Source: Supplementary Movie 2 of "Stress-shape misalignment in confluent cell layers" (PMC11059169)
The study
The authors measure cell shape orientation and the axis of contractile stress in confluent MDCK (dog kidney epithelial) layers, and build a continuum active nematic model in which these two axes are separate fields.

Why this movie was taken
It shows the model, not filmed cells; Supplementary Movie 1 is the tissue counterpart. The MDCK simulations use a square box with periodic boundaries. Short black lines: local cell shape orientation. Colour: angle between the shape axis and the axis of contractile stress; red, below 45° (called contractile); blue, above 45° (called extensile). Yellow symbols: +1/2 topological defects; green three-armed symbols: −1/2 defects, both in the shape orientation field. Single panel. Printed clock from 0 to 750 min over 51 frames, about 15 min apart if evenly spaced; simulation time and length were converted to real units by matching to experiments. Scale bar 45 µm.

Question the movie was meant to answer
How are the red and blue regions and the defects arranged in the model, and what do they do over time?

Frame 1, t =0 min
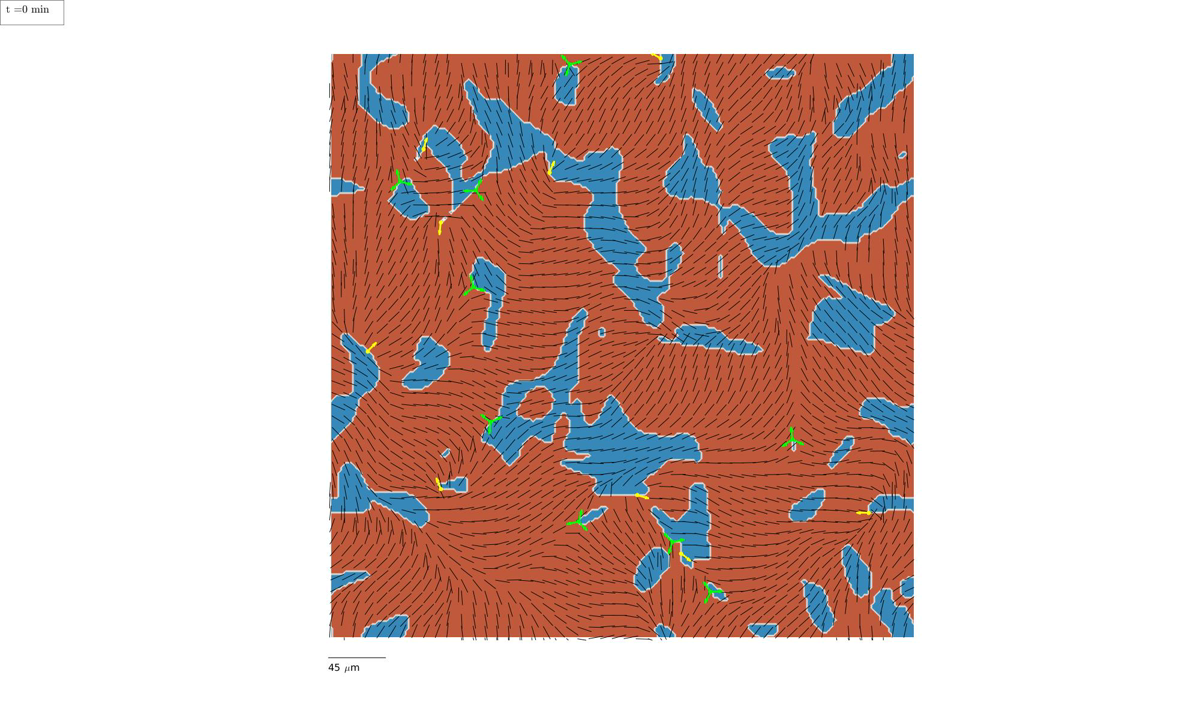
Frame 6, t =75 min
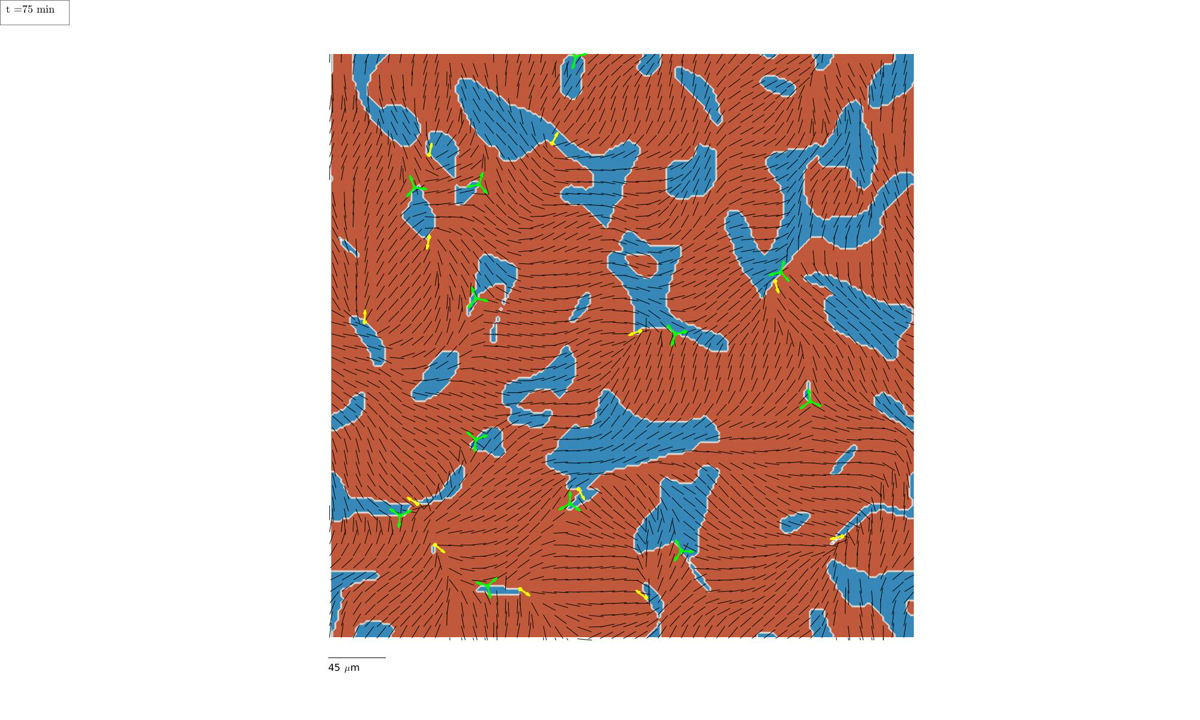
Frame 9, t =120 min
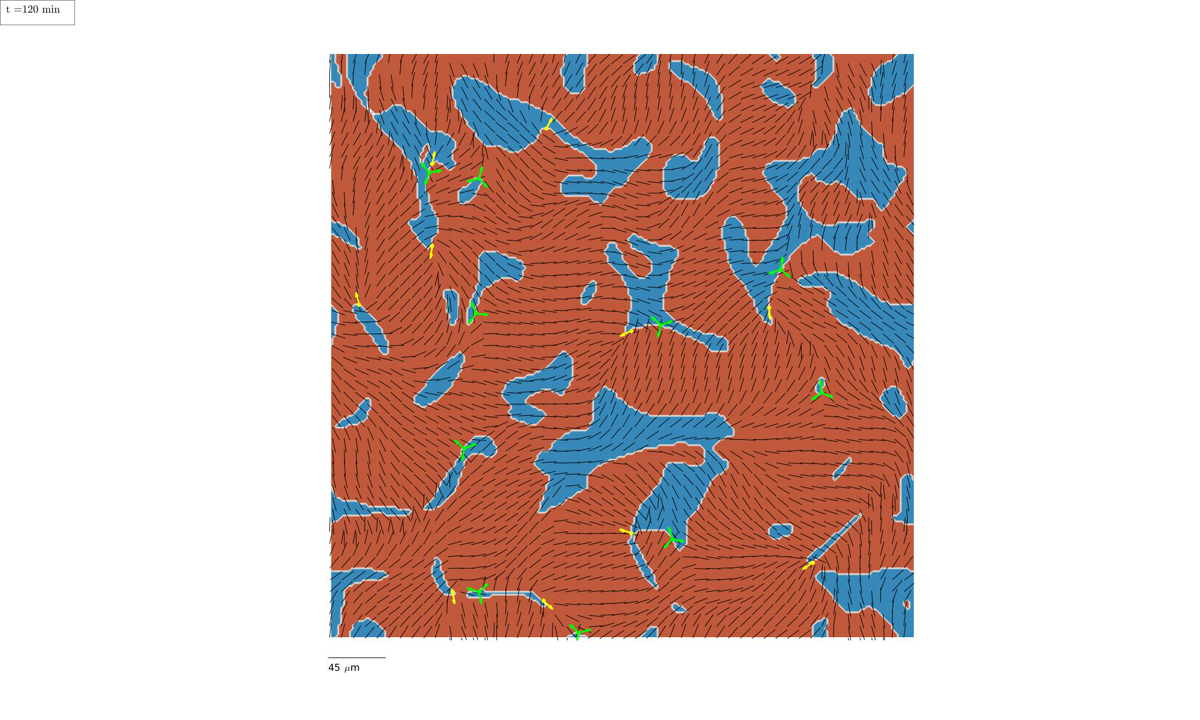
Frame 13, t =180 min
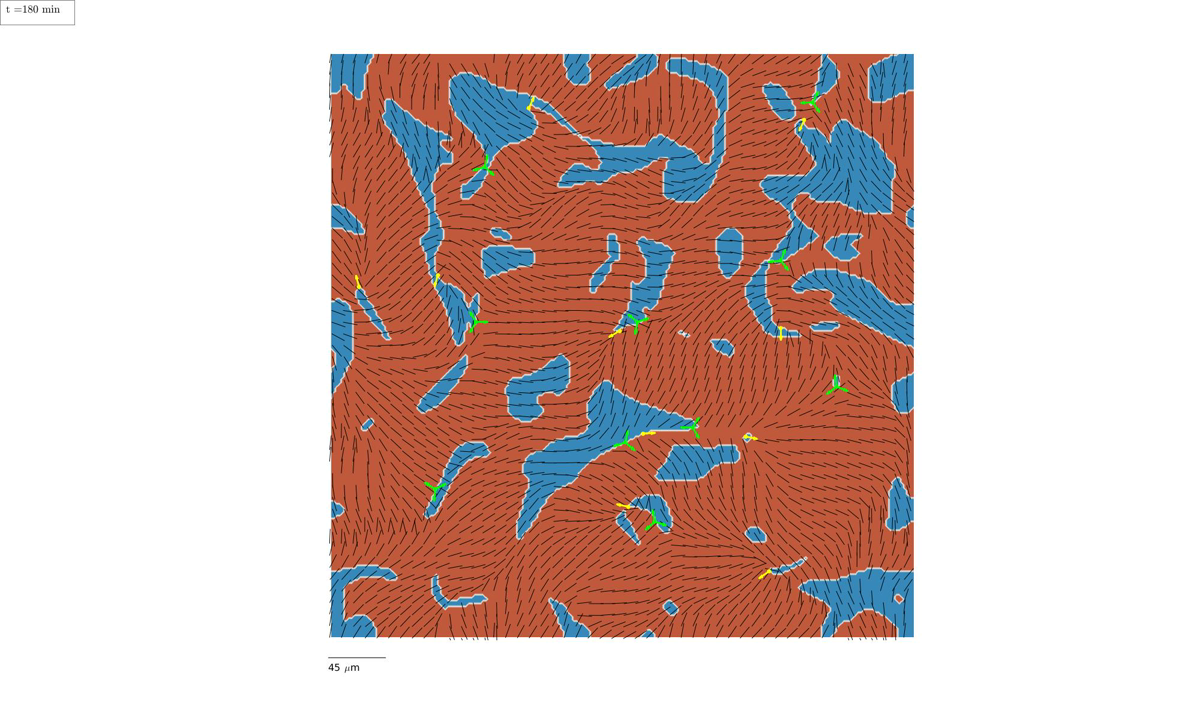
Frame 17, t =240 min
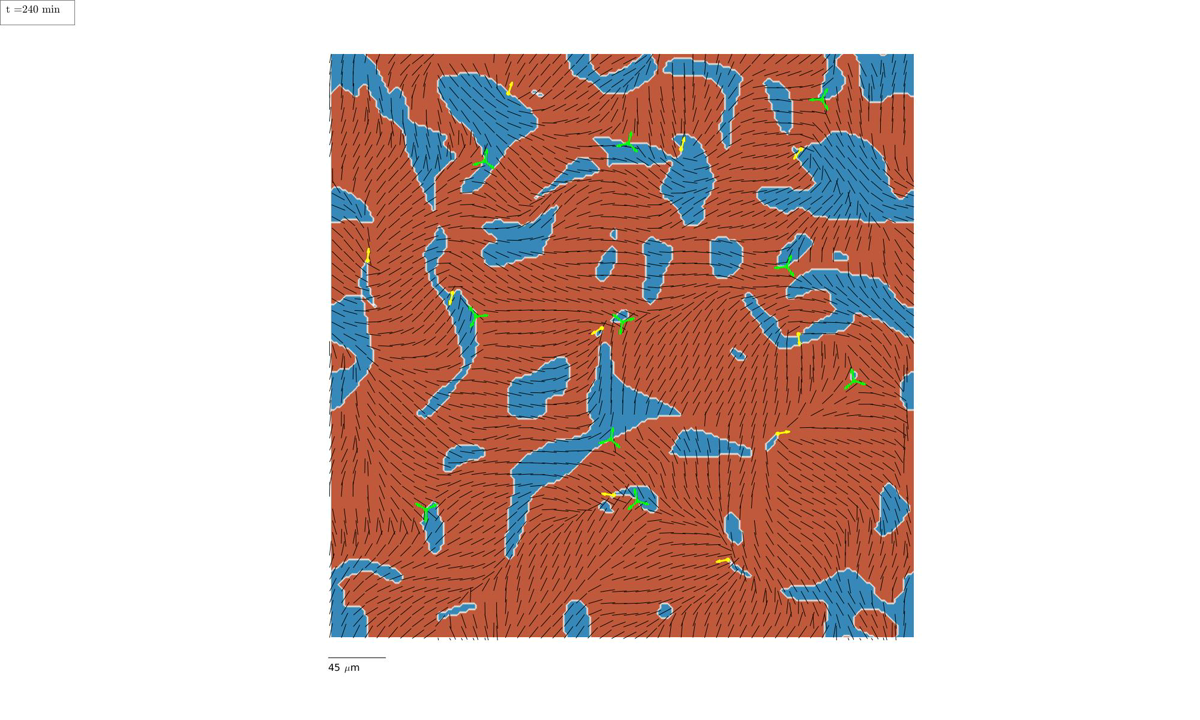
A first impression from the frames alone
Sharp kink seams between near-perpendicular cell orientations come before specks and then defect pairs. At 0–30 min the shape axes in the lower left turn abruptly from near-vertical to near-horizontal across an oblique line. Extensile specks appear on or near it before pairs form there by 45–60 min. A similar seam lies in the lower right from at least about 600 min. It carries only a speck at 705 min and a pair by 720 min. In these cases the sharp bend is visible before much extensile tissue. It may therefore be the common cause of both the patch and the pair, which would weaken the idea that extensile tissue itself triggers births. That causal reading is inference.

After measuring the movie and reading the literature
Sharp fanning seams foretell new defect pairs
In one simulated cell sheet, new pairs of orientation defects opened where cell directions already fanned apart sharply (24 of 24 testable births, 45 minutes ahead), whether or not 'extensile' tissue touched the spot, which is the textbook way contractile active layers make defects.

Limits first. Cause cannot be tested here: the movie draws neither flow nor stress axis, and shows one run. The tissue movie cannot test it either, because adding 40 degrees of angle noise to the model erases the signal in the same way.

The movie shows a computer model of an epithelial sheet. The question was whether sharp seams in cell orientation come before extensile specks and defect pairs, and whether they cause both.

The two named cases are real. In the lower left a bare seam gains a speck by 15 min and a pair by 45 min. In the lower right a seam visible by 600 min has only a speck at 705 min and a pair at 720 min. Two corrections: another early lower-left pair came out of an existing extensile tongue, and the distortion is mainly splay, axes fanning away from the seam, not bend.

I rebuilt the orientation field from the drawn lines; it recovers 1083 of 1137 printed defects. Of 32 births, 25 were away from the edge. Forty-five minutes ahead, splay at the future site exceeded the control 95th percentile in 24 of 24, and in 17 or 21 of 21 at 60 min depending on radius. Pairs separated along the seam in 23 of 24. Birth followed within an hour at 73% of the sharpest peaks and almost no mild ones. Yet 19 of 53 uncensored strong seams gave no birth, mostly because an existing defect arrived first.

Extensile tissue added nothing detectable: at equal splay it touched 16 of 24 future birth sites and 16 of 24 non-birth sites. The paper holds a stronger control: with equal elastic constants, Fig. S1 has essentially no extensile patches but many defects and clear seams. So the reader's doubt about extensile triggering is supported.

The common-cause half is not. Only 5 of 25 fresh patches were followed by a birth, and extensile tissue was there before the seam in 10 of 25 births, after it in 10. My own idea, that the sliver opens between the partners as a by-product, also failed (4 of 25). What makes the specks is left open.

The mechanism is textbook. The review PMC6104062 states that contractile nematics are unstable to splay, that distortion gathers into walls, that walls are preferred sites for pairs, and that the +1/2 leaves along the wall. What remains is a small measurement that mismatch did not shift birth sites in this run.

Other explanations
1. Extensile tissue is required for, or triggers, births: about 5%. For: some blue lies within 14 px in 92% one frame before and 100% at birth; extensile tissue was there first in 10/25. Against: equally common at splay-matched non-birth peaks; Fig. S1 has defects without patches. A modest effect either way is not excluded at n = 15-24; red-only strong seams gave births in 9/10, blue-touched in 25/43 (p = 0.076).
2. Tautology (steepness is just the birth itself): likely in the last frame; does not explain the 45-60 min lead.
3. Drawing artefact: about 2%. Defects are recovered; rms splay is 10.4 red, 11.9 blue, 13.5 interface.
4. Seam as common cause of patch and pair: about 10% in general; fits the two named specks, but 20/25 fresh patches had no birth.

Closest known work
PMC6104062 (Active nematics review; opened by keyword passages): contractile nematics are unstable to splay; distortions localise into walls, preferred sites for +/-1/2 pairs; the +1/2 moves off preferentially along the wall. Same: seam type, seam-then-pair order, direction of separation. Left as new: only the measurement that shape-stress mismatch adds nothing detectable at matched splay in this two-field run.
PMC11059169 (source; opened): same model and movie; static defect-interface association, and Fig. S1 defects without patches.
PMC9929493 (spatially varying activity; search abstract only): activity jumps trap existing defects; not births on seams.
PMC10019763 (myoblast contractile nematic; search abstract only): contractile sheets with self-propelled +1/2; no seam prediction seen in the abstract.

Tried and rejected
Seam as cause of patches in general: 5/25 followed by births, AUC 0.66. Seam first in every birth: 10 first, 5 tie, 10 later. Bend as the predictor: weaker than splay. Extensile sliver opening between the pair: 4/25 at birth, 14/25 one frame before. A model-tissue difference in splay bias (1.54 vs about 1.0): withdrawn, since 40 deg noise takes the model to 1.04. First matched-control script returned no output; rerun in a check. Limits: 16 unpaired +1/2 starts, so some strong seams scored as failures may be missed births; 7 of 32 births near the edge were dropped.

